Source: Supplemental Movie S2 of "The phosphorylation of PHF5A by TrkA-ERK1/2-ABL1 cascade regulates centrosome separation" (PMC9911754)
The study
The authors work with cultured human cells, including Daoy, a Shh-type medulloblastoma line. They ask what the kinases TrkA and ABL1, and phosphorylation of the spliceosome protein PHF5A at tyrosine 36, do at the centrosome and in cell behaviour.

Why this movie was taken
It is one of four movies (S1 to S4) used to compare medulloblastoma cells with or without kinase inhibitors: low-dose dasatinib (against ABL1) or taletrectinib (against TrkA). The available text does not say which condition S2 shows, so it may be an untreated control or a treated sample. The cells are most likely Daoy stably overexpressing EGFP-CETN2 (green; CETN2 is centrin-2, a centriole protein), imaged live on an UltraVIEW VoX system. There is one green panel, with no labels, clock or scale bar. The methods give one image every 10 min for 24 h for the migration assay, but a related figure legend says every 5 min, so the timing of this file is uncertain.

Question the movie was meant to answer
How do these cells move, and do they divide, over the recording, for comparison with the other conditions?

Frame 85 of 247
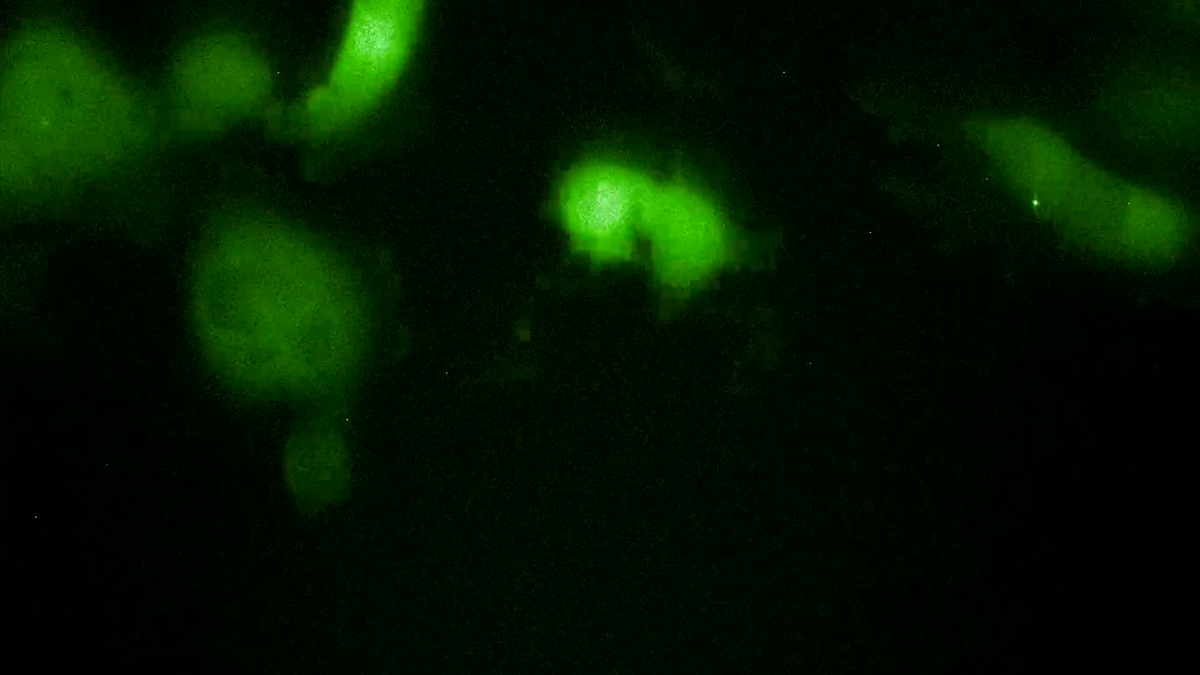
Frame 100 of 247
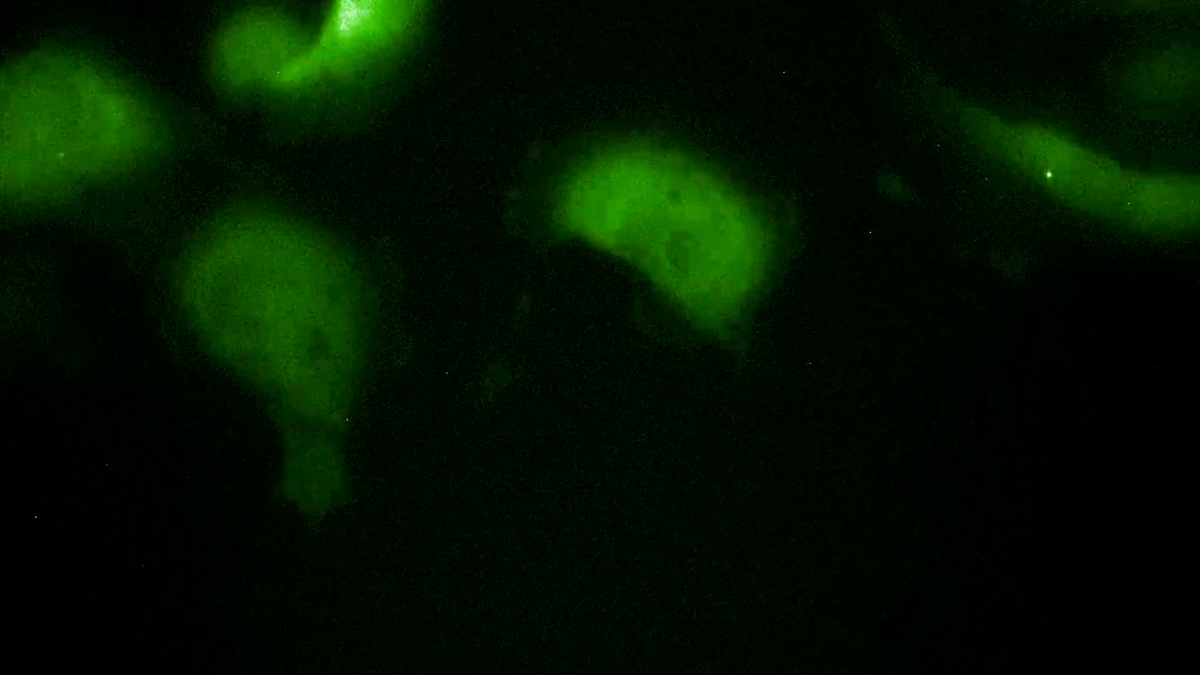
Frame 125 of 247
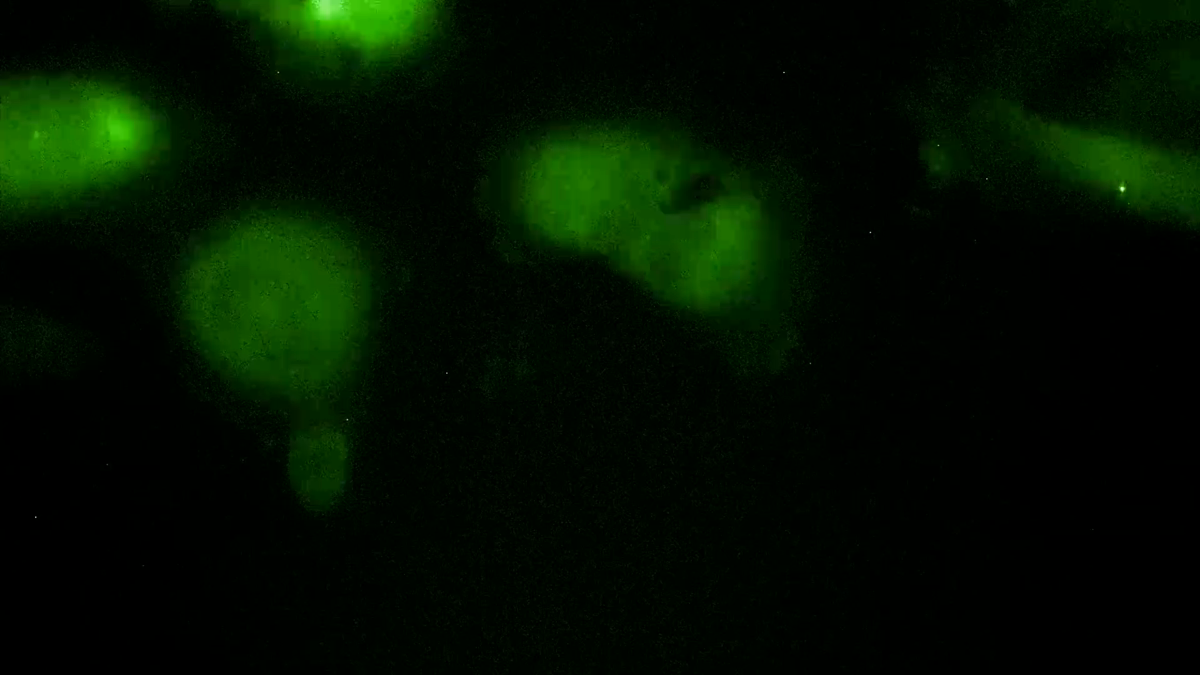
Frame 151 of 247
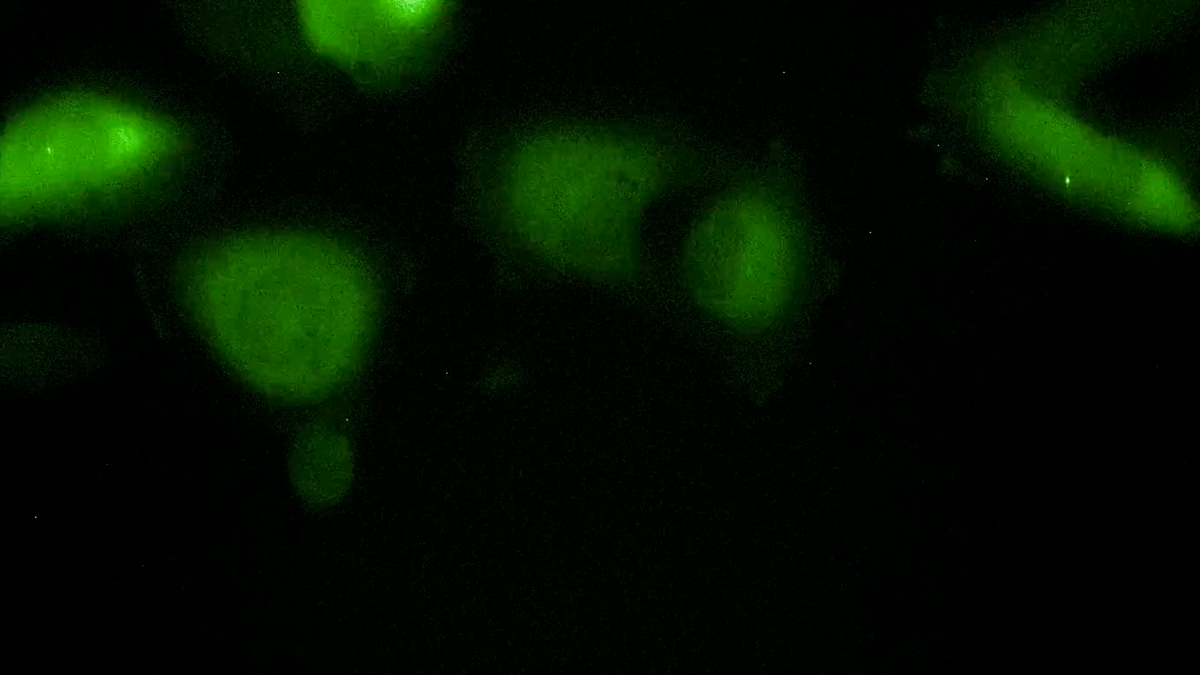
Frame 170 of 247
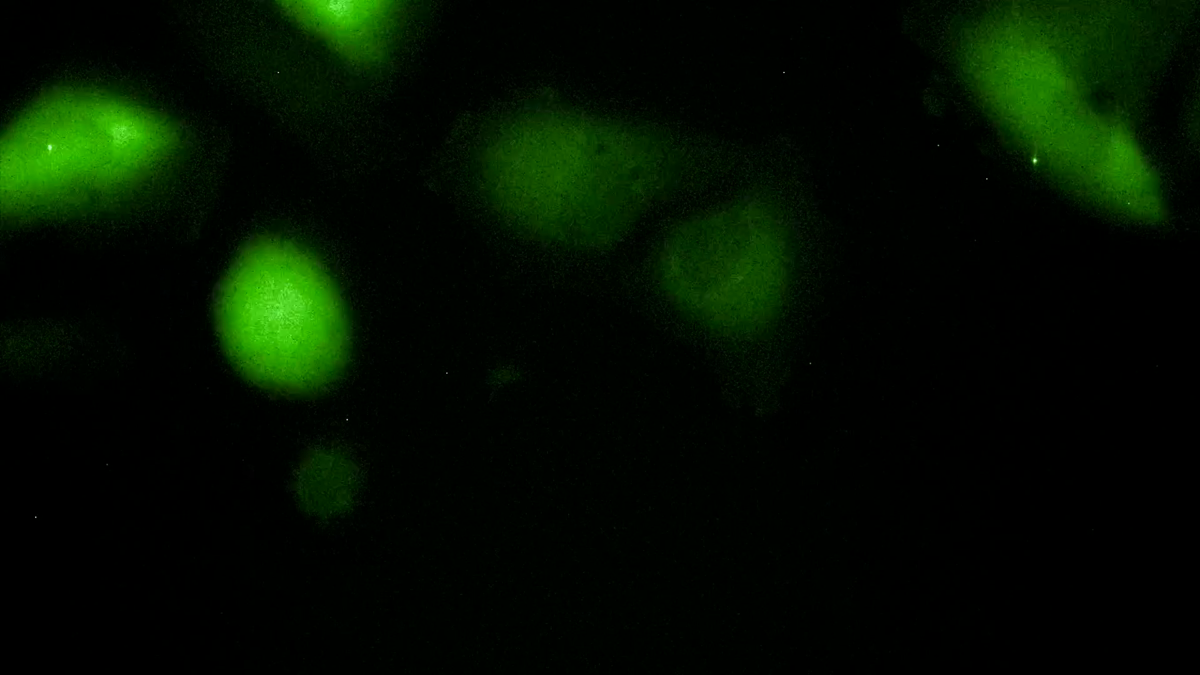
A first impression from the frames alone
Cytoplasmic stub outlasts its cell's division, then becomes ragged, compacts and brightens. Frames show the neck thinning and thickening repeatedly (85, 100, 106, 127, 148). The stub stays behind as a dim round body while the parent rounds and divides (170-194). It turns ragged near 225 and is smaller and brighter by 231-246, next to the lower daughter. Actomyosin cortices are known to bleb and contract. If the stub is detached, contractility persists in a fragment that probably lacks a nucleus. If a thread survives, the brightening could instead be cytoplasm returning from the daughter. Either way, a mitotic cell may leave part of its cytoplasm outside division and later recover it.

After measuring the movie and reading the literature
Cell lobe left outside division later regains brightness
In one dividing cancer cell, a rounded lobe of cytoplasm stayed outside the division, and after a daughter cell reached it the lobe turned ragged, shrank and became about 1.7 times as bright, with roughly 30% more total signal, which may mean that cytoplasm flowed back in.

This is one event: one lobe, in one of two clearly followed divisions, and none seen in three other movies. The decisive tests (photobleaching, membrane, myosin and DNA markers) cannot be run on one green channel, so continuity, refilling and contractility are inferred.

A spread cell that rounds to divide normally pulls in most of its cytoplasm and stays moored by thin retraction fibres. This Daoy cell did not pull everything in. The stub is the tip of the lower lamella it already had at frame 1; it narrowed and became a round lobe by frames 88-106. Its bridge thickened and thinned until about 165, as the first reader said, though parent glare makes the values soft.

The parent then divided with the lobe outside. In averaged mitotic frames the gap falls to 4-9 grey levels, against 1-2 in background and 45-50 in the lobe, with no visible thread; single frames reach 17, so a faint tether is possible. The lobe's total held at 140k-153k over 168-217. A strand then linked it with the lower daughter's side (194-204), and by 213-220 the daughter had reached it. The ragged shape began at 221, just after contact, an order the first reader did not note.

The lobe then shrank by 20% and its mean rose 1.7-fold. By the first reader's own test, a constant total would mean contraction. After glare correction the total rose about 30% (145k to 188k; 25-30% across thresholds). The two usable rounding cells changed by -5% and about +10%; a third was saturated. This leans towards returning cytoplasm.

Several results go the other way. Unrelated boxes drifted from -25% to +16%, so part of the 30% may be drift. The fastest rise, 221-229, comes when the visible neck is dim again. No matching loss from the daughters is measurable, and none could be at this size. A daughter ruffle merging with the lobe, or contraction plus drift, remains possible.

The legends identify S2 as dasatinib 5 nM; with one event and no repeat, neither frequency nor drug dependence can be claimed. The paper cites the movies only for migration and proliferation; Fig. 7 and Fig. S6 do not show this.

Daughters respreading along retraction fibres (PMC7614879) and blebbing, rejoinable parts without a nucleus (PMC4552846) are known. What remains new is the size of the lobe left out and its rise in signal after daughter contact: a variant, seen once.

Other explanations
1. Contraction and thickening with constant contents, plus photometric drift (about 0.3). FOR: area falls as the mean rises; ragged-then-round sequence; rise occurs when the neck is dim; drift of up to +16% in another cell and black clipping could cover much of the +30%. AGAINST: constant contents with 20% less area give x1.25 in the mean, not x1.7; two rounding cells nearly conserve their totals.
2. A ruffle or bleb of the lower daughter overlaps or merges with the lobe, so the later bright body is partly daughter protrusion (about 0.2). FOR: the centroid jumps about 13 px in x between 219 and 221, and shape changes abruptly just after contact. AGAINST: the body stays at that site, rounds up there, and a darker neck separates it from the daughter at 225-229.
3. Glare, focus or display artefact alone (about 0.05). AGAINST: halo correction and thresholds leave the rise; no sharpness jump; other cells do not brighten together.
4. A separate nucleated cell or dying body: very unlikely. It forms from the parent's lamella, and no nucleus-like disc or centriole spot is visible; no DNA label exists to prove this.

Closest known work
Nearest, opened at passages: PMC7614879. In MCF10A cells, retraction fibres persist in mitosis, daughters respread along them into the mother's footprint, and Ras-driven contractility can sever fibres. SAME: adhesive connections left outside the rounded body, a daughter returning along them. DIFFERENT, and what is left as new: a large rounded lobe rather than thin fibres, and its later rise in signal after daughter contact (one event).
PMC4552846, opened at passages: anucleate fragments cut from Dictyostelium and human leukocytes bleb vigorously; when cytoplasm was only pinched apart by a needle, the halves rejoined on release. SAME: a part cut off from the nucleus stays active, and cytoplasm can reconnect. DIFFERENT: microsurgery, unrelated to mitosis; our stub was quiet for about 50 frames while isolated and turned ragged only after contact.
PMC4872764 (abstract only): cells that stay elongated through mitosis in 3D collagen. PMC9106588 (abstract only): adhesion disassembly needed for rounding and retraction fibre formation.
No paper on a lobe left out of mitosis and refilled surfaced in nine title/abstract searches, which were noisy.

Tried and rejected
The first watershed segmentation of the stub failed, with areas jumping between about 100 and 3,000 px, and was discarded. The threshold-plus-neck cut fails at 91-99, where no neck minimum exists, and before mitosis its totals include neck and glare; those are not used as stub totals. A maximum-based gap search may include a fixed hot pixel, so it was repeated with median filtering. A half-circle sum away from the daughter depended on the drifting centre and is not quoted. Contraction with constant contents was tested against rounding cells and fits less well, but is not excluded. A uniform gain change or a focus jump is not supported. Searching the daughters for a matching loss was uninformative. Repeats sought in S1, S3 and S4: none found. A drug link (dasatinib 5 nM) cannot be drawn from one event.

